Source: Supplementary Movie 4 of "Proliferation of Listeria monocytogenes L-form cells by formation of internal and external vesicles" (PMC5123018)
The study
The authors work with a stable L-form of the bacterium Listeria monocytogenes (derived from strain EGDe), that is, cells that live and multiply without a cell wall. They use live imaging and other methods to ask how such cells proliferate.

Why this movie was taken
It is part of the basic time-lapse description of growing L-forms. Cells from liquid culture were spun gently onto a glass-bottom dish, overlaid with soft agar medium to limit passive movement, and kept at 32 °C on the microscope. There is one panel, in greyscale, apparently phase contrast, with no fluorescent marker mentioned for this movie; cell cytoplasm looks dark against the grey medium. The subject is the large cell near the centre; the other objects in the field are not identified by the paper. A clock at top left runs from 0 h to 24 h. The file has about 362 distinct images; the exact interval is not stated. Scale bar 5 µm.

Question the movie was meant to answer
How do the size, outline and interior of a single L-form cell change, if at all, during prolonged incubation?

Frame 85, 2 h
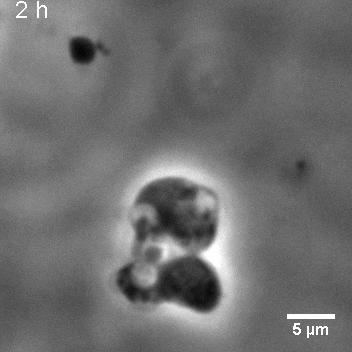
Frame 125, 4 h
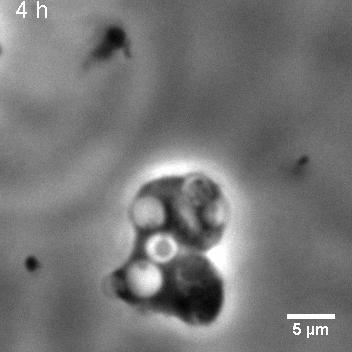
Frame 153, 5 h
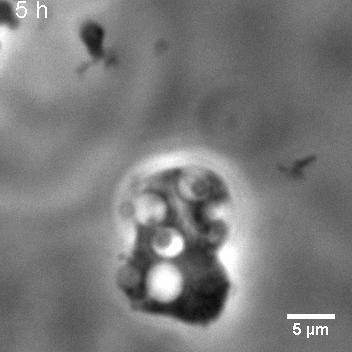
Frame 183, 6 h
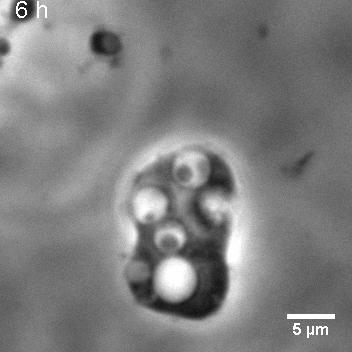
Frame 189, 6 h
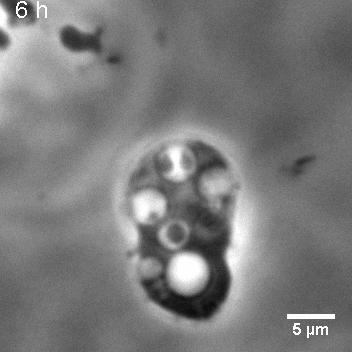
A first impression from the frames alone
A compact neighbour deforms, grows tails and later appears as two dense bodies joined by a beaded thread. Frames show one smooth sphere for about 1.5 h, short projections from about frame 83, an elongated or dumbbell form around 186-227, two touching bodies from about 269, then a pair joined by a thin beaded link in frames 351-357 and 417-475. Two bodies persist to the end. This could be a small L-form dividing by extrusion and tube pearling, so proliferation may be visible in the object the movie was not about. Pearling is known in lipid tubes with excess area or tension. Identity and continuous lineage are not established: other bodies drift through, and two bodies may overlap earlier.

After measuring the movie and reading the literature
Bystander L-form buds a tethered second body
A small round wall-less bacterium beside the filmed cell loses its round shape for hours and pinches into a large and a small body joined for a time by a beaded thread, which is the budding-and-pearling route the paper itself describes.

Nothing in this phase movie can test what the two bodies contain, whether the thread is membrane, or whether scission follows. What can be tested is shape and lineage, in one object.

For two hours the bystander at upper left is a 2.5 µm ball (aspect ratio 1.06, 31 frames), already with a faint satellite bead. From about 2.5 h it grows corners and tails and stays irregular for hours; some shapes are merely views of a tumbling body. At frames 185-231 two lobes are found in 14 of 24 images, always within one connected dark object. The neck between lobes then becomes fainter window by window, from 0.86 of lobe darkness to 0.52 at 323-341.

Did the second body arrive from elsewhere? No separate component is found near the object at 121-259, and the same test does see the bodies once they part. A faint neighbouring spot, masked in that test, is still present beside both lobes in 44 of 45 later frames, so it did not become the daughter. Arrival along the optical axis cannot be fully excluded.

The thread is less uniform than the first reader said. At 405-509 it beats control paths in 49 of 53 frames, but at 343-379 in only 4 of 12. After 510 the bodies are too close to resolve a link. Their spacing is 4.1-4.4 µm up to about frame 500 and 2.5-3.05 µm in later windows. So a bud with a beaded link lasting some hours is supported; division is not shown.

The mother ends near its starting size (2.45 against 2.47 µm by the same measure), beside a smaller body of 1.45-1.8 µm. Total volume is 1.06-1.51 times the start, too uncertain to call growth. Excess membrane is a fitting but untested cause; osmotic shrinkage gives similar forms elsewhere.

The process is the paper's own. Its text says round Listeria L-forms become irregular, bud and leave vesicles joined by pearled strands; Figure 1a-d shows this, Figure 6 draws it, Figure 5 and Supplementary Figure 5 give membrane, GFP and DNA evidence for other strands. Of four other movies opened, one shows the bud sequence, one multiple protrusions, two beaded strands; none shows the whole sequence in one cell. Other L-form and protocell papers describe the same shapes. The cell is undescribed, but the finding is ordinary here: one further example, of low interest.

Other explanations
1. Second cell drifts in and sticks. For: other bodies pass (frame 113). Against: none found at 121-259 by a test that sees the separated bodies; neck deepens gradually over about 5 h. An approach along the optical axis cannot be excluded. About 5%.
2. Two cells overlapping from the start. For: they overlap again at 243-251 and 283-285. Against: aspect ratio 1.06 in 31 frames over 2 h while moving. About 3%.
3. A pre-existing tether bead swelled into the second body. For: a bead is there from the start. Against: the body is a broad lobe of the mother at 199-221. About 4% alone; would still be the paper's pearling.
These three and budding (88%) are alternatives for the second body's origin.
Cause, a separate question: membrane synthesis or osmotic shrinkage. Shrinkage gives like shapes in protocells (PMC10963365). Summed volume did not fall in any of six estimates, and the dish was sealed, but neither settles it. Area rising faster than volume is forced by the geometry and is no test.

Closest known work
Nearest: PMC5123018 (source, opened): same organism and modes; only this individual cell is undescribed.
PMC10963365 (passages opened): Gram-positive protocells go spherical -> ovoid -> dumbbell, and filaments become strings of beads, explained by membrane/volume mismatch; different organism.
PMC4244569 (passages): L-form blebbing and tubulation from raised area-to-volume synthesis; other species.
PMC7434903 (passages): B. subtilis L-forms, excess area, pearling in channels.
PMC3368840 (passages): Listeria internal vesicles as progeny; not external budding.
PMC9961397 (passages): simulated growing membranes tubulate or bud.
Left as new: nothing beyond one more example.

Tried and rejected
First script gave no output, redone. Fixed-threshold tracker lost the object or jumped to a bead; replaced by windowed half-max medians. Area/volume ratio rejected as a test of excess membrane. My earlier wording that the tether is unbroken for over 12 h is withdrawn: the link passes in 4/12 testable frames at 343-379 and is unresolved after 510. Two lobes also score in 4 of 20 frames at 121-159, where tails or bent shapes rather than a bud may be responsible. Fall of mother diameter from 2.43 to 2.2-2.3 µm not claimed as shrinkage, since contrast and focus also fall. Projected-area rise not read as growth.

